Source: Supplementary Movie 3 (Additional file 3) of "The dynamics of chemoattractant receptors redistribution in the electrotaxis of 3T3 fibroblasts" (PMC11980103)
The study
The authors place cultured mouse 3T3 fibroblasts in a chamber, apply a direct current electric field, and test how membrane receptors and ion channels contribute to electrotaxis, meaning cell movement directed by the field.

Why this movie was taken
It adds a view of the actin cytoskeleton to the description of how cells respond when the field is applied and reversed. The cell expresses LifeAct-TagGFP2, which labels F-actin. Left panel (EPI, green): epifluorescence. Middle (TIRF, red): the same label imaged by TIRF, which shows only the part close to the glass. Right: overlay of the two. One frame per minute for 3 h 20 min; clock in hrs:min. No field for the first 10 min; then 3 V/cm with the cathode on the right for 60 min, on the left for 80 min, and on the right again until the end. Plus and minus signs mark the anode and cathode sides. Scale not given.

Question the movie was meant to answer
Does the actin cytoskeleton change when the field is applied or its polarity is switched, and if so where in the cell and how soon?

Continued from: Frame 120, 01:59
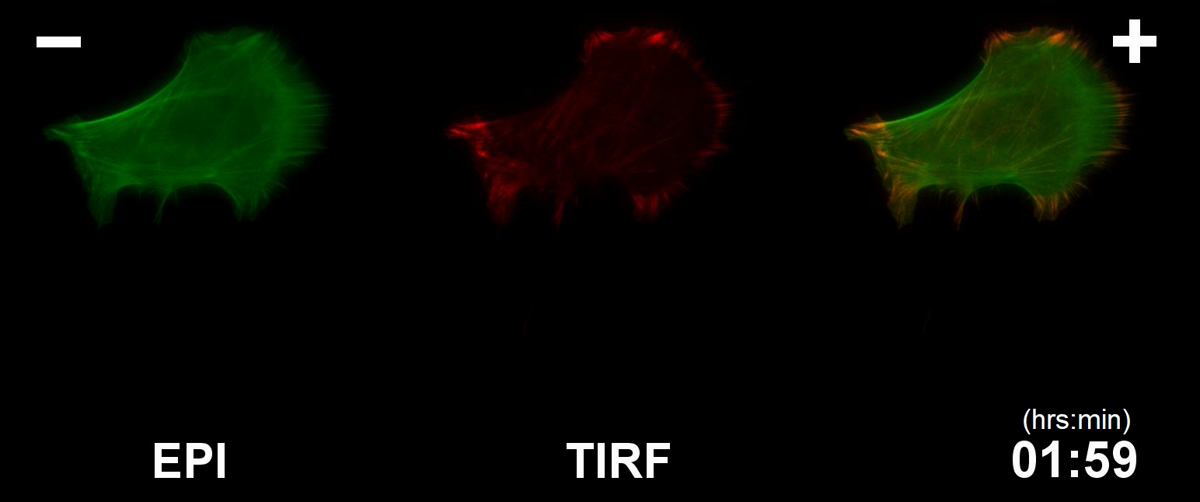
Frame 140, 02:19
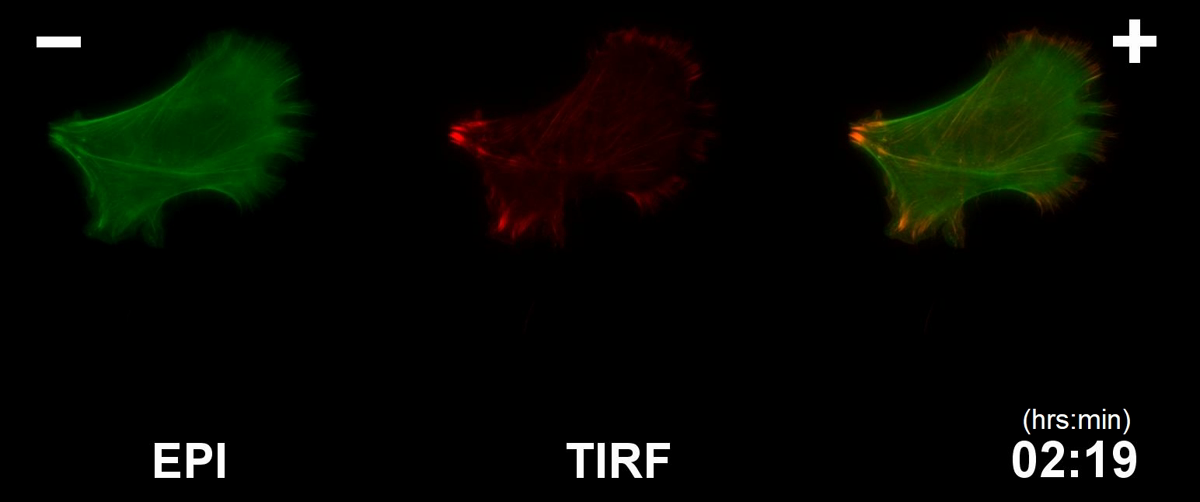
The cell is widening its cathode-half foothold while the anode-side margin begins to give up its anchors, but it still stretches more than it moves. The foot under the former tail sends out a thin lobe by 02:06. Its sheet then fills the gap to the old flank spike, absorbing it by about 02:16, and a second small lobe appears there by 02:19. Stronger TIRF streaks in the foot suggest that new adhesions are stabilising this growth, which still runs mostly across the field.

The tail tip does not become the front: its TIRF signal condenses into a few brighter streaks, a small fringe at 02:09 recedes, and the tip holds its place. A prominent bundle now runs from it into the body, and the edge between tip and foot bows inward, so the tip is probably carrying myosin-generated load.

On the anode side, the streaked arc breaks into notches from about 02:09, deeper by 02:19, while TIRF signal along the margin falls by about three-fifths. Patchwise adhesion release under tension fits this, with spikes marking the remaining contacts. The clearest release is at the upper corner of the old front, whose dense contact disperses within a minute at 02:16–02:17, after which the edge there rounds off behind fine spikes.

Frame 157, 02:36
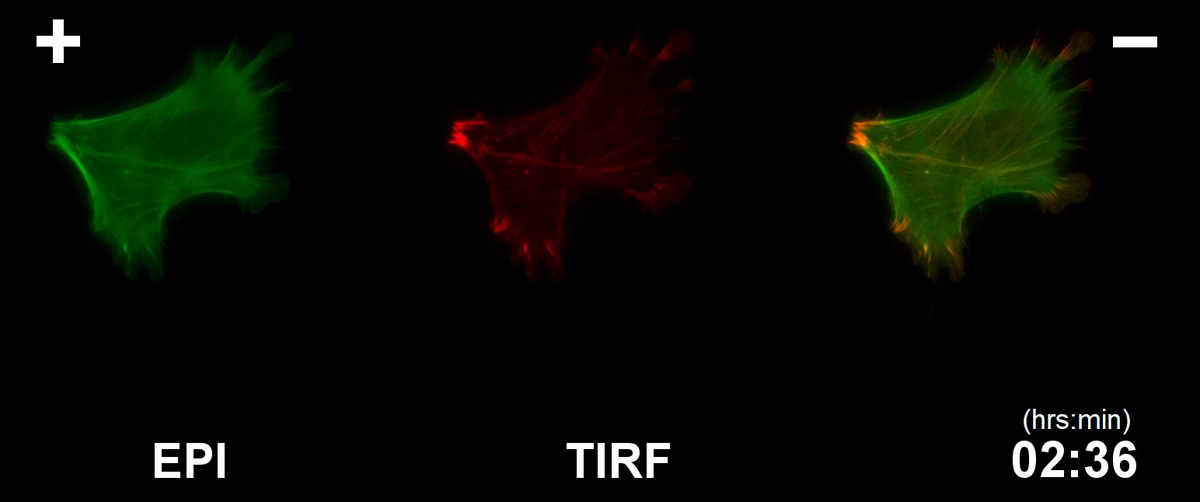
The cell starts protruding again on the side that has just become cathodal, within minutes of the second reversal at 02:30, but only at a few anchored points. Until then this margin was still retracting, with deepening notches and shrinking TIRF streaks. A small rounded lobe is already visible at its lower corner by 02:29–02:30, before the displayed polarity changes, so the field probably amplified this site rather than creating it. From about 02:32 the lobe grows, and by 02:36 it is a distinct fan; TIRF signal along the margin, lowest near 02:29, has about tripled by 02:35. Small fans tip the upper spikes, while the margin between them stays drawn in and keeps losing ground until about 02:35. Surviving adhesions probably supply footholds for renewed Rac- and Arp2/3-driven assembly.

The opposite end does not collapse as the old front did after the first reversal. The foot keeps lengthening across the field, splitting into streaked prongs, while its outer corner is trimmed back. The edge bundle from tail tip to foot brightens from about 02:20, well before the switch, and TIRF signal at the tip still increases slightly. This suggests growing contractile load on a still-anchored end, likely to slow any forward movement.

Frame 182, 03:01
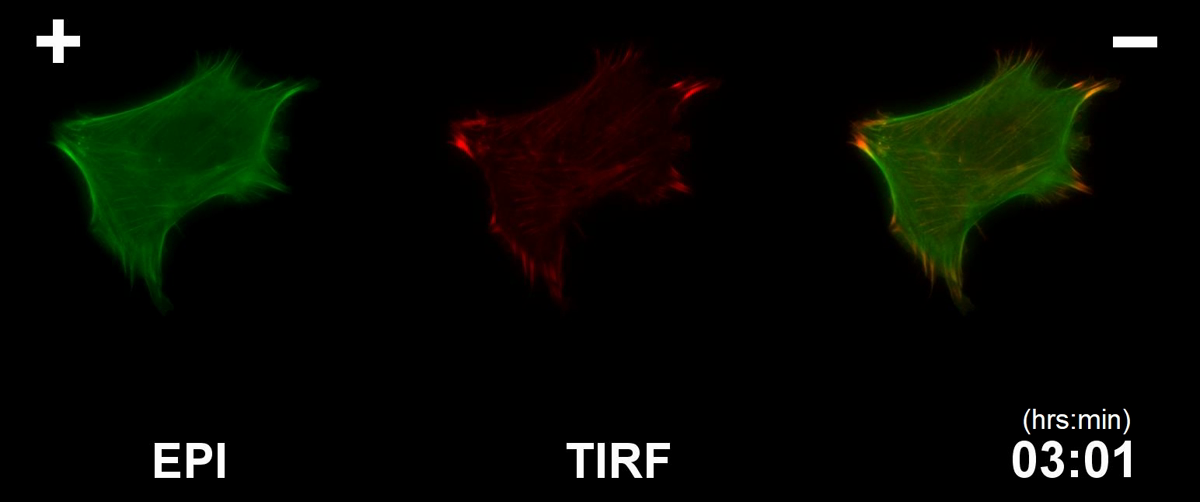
The cell is turning its new cathode-side footholds into tensioned corners rather than a broad lamellipodium, so 31 minutes after the second reversal it still has no dominant front. The lower fan narrows by 02:40, re-expands briefly around 02:49, then becomes a streaked corner that draws back. A spike above it grows a fan, largest around 02:46, which sharpens by 02:53 as its TIRF streaks strengthen, while the topmost spikes retract. Between these corners, the ragged margin becomes a smooth inward curve lined by an F-actin bundle. Maturing adhesions and myosin contraction have probably outpaced branched-actin growth, although a small lobe on this margin at 03:01 hints at renewed protrusion.

The anode-side tip shifts only slightly, but its anchorage responds to the reversal after a delay: its TIRF signal keeps rising until about 02:44, then falls by about two-fifths by 03:01, while the signal along the cathode-side margin has risen several-fold from its low before the switch. The long bundle running from the tip into the body fades among finer fibres, suggesting load is being redistributed without rear release. The foot still extends across the field from its cathode-side prong. The cell responds to polarity, but existing anchorage probably limits repolarisation.

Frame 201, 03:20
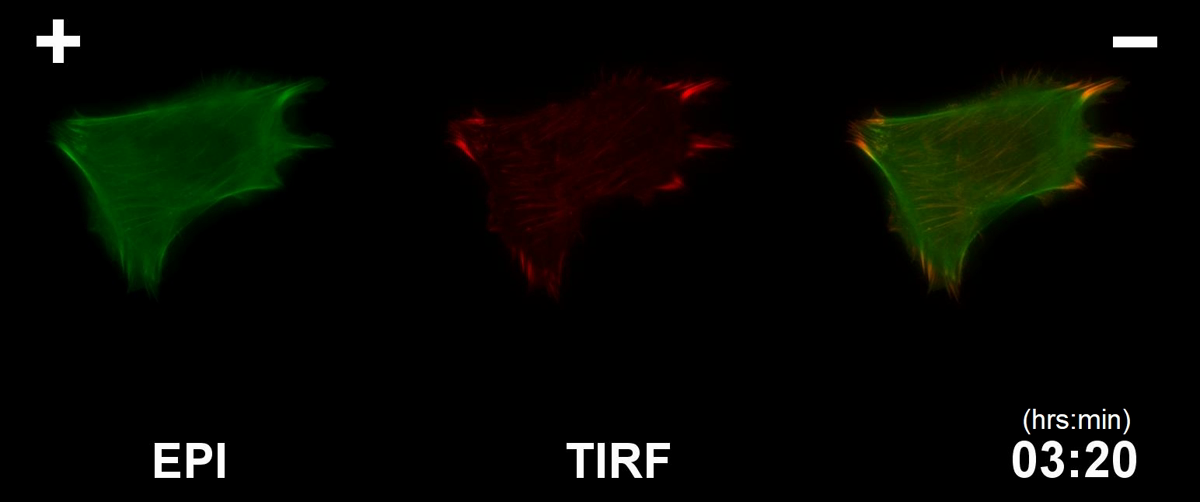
The cell turns its latest cathode-side protrusion into another anchored corner, so 50 minutes after the second reversal it still lacks a dominant front. The small lobe noted at 03:01 spreads into a rounded fan by 03:04, then narrows by 03:07 as radial TIRF streaks appear in it. By about 03:11 it is a tapered spike with a strong streak, and the edges beside it bow inward; small fans at its tip then extend it a little further toward the cathode. Branched actin probably made the fan quickly, then maturing adhesions and contractile bundles held its core while the unsupported sheet withdrew.

Elsewhere, protrusion across the field declines. The foot loses its thin terminal lobe by 03:04 and shortens slightly, while the upper margin flattens behind fine retraction fibres. A small TIRF contact on the anode-facing flank also fades. The anode-side tip hardly moves, yet its TIRF signal has fallen to less than half of its 02:44 peak, while TIRF signal along the cathode-side margin goes on rising. Adhesion-linked actin is thus shifting toward the cathode even though the outline is not.

Across this movie, reversals change where actin protrudes within minutes and shift near-glass actin between the two ends over tens of minutes, whereas whole-cell repolarisation is slower, probably paced by adhesion and tension. The first lamellipodium began before the field, so onset is the weakest evidence; one cell cannot establish how general this is.

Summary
A fibroblast advances when branched actin pushes its edge outward, adhesions grip that actin, and myosin-loaded bundles pull until the rear lets go. LifeAct reports the actin; adhesion and tension are inferred. Before the field the cell was stretched between anchored corners, but its upper cathode-side fringe began to widen at about 00:07. After onset at 00:10 this growth sped up into a broad lamellipodium by 00:17. The tail held until its bundles failed successively at 00:46–00:47, leaving remnants on the glass; the front advanced again from about 00:50 and the anode-side corner shifted by 01:09, as the front stalled. After reversal at 01:10 the old front passed into net loss by 01:11 and was spiky by 01:17, while a foot grew slowly near the new cathode end, mostly across the field. After the second reversal at 02:30, small cathode-side fans formed by 02:36 but narrowed into anchored spikes. The cell ended at 03:20 without a dominant front, although near-glass actin had shifted back toward the cathode side.

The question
The movie answers partly. Actin changes lie mainly at the two ends and margins. Onset is weak evidence: the cathode-side fringe was already growing about three minutes before the field, and then grew one and a half to two times faster. The first reversal is clearer: a front that had merely stalled starts losing ground within about a minute (01:11) and its sheet is gone by 01:17, whereas the opposite end strengthens its TIRF contacts from 01:20, bears a tiny fan by 01:27 and a foot by 01:59. After the second, cathode-side fans are distinct within six minutes (02:36), but one lobe was present before the switch. Near-glass actin gives the steadiest response. Along the right-hand margin its TIRF signal falls more than tenfold while that side faces the anode (01:35 to 02:29) and recovers about ninefold within 20 minutes of the second reversal; at the other end it rises from 01:20 until 02:44, then falls by more than half. 3T3 cells as a population do migrate to the cathode at 3 V/cm (PMC11231101), but with one cell, a ten-minute baseline and no field-free control, causation here remains probable rather than proven.

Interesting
First, the tail bundles recoiled within single frame intervals, leaving actin remnants on the glass that dimmed only slowly until the image border cut them off, and the front advanced minutes later. Bundles or their adhesion links may fail before adhesions detach, and lost tension may permit protrusion. Rupture is fairly certain, its effect on the front speculative. Laser-cut a bundle while imaging paxillin and a membrane-tension probe.

Second, the old front collapsed within minutes of the first reversal, but replacement took far longer. Sensing may be fast while adhesions and stress fibres preserve the old polarity. The order is not general: the GFP-filled cell in the study's companion movie protruded toward its new cathode within 4–8 minutes, while its old front withdrew mostly after half an hour. This cell's front was already stalling, which may have hastened its collapse. Image Rac activity with paxillin across many reversals, with and without mild ROCK inhibition.

Third, after the second reversal, fans repeatedly became spikes as TIRF streaks strengthened. Adhesion maturation and contraction may outcompete branched assembly, although prolonged field exposure or light damage could also weaken protrusion. So could the label: in stem cells, high LifeAct-TagGFP2 expression slows actin turnover and migration (PMC6397297). The pattern is clear, the cause uncertain. Compare unexposed and low-expressing controls, and photoactivate Rac at a spike.

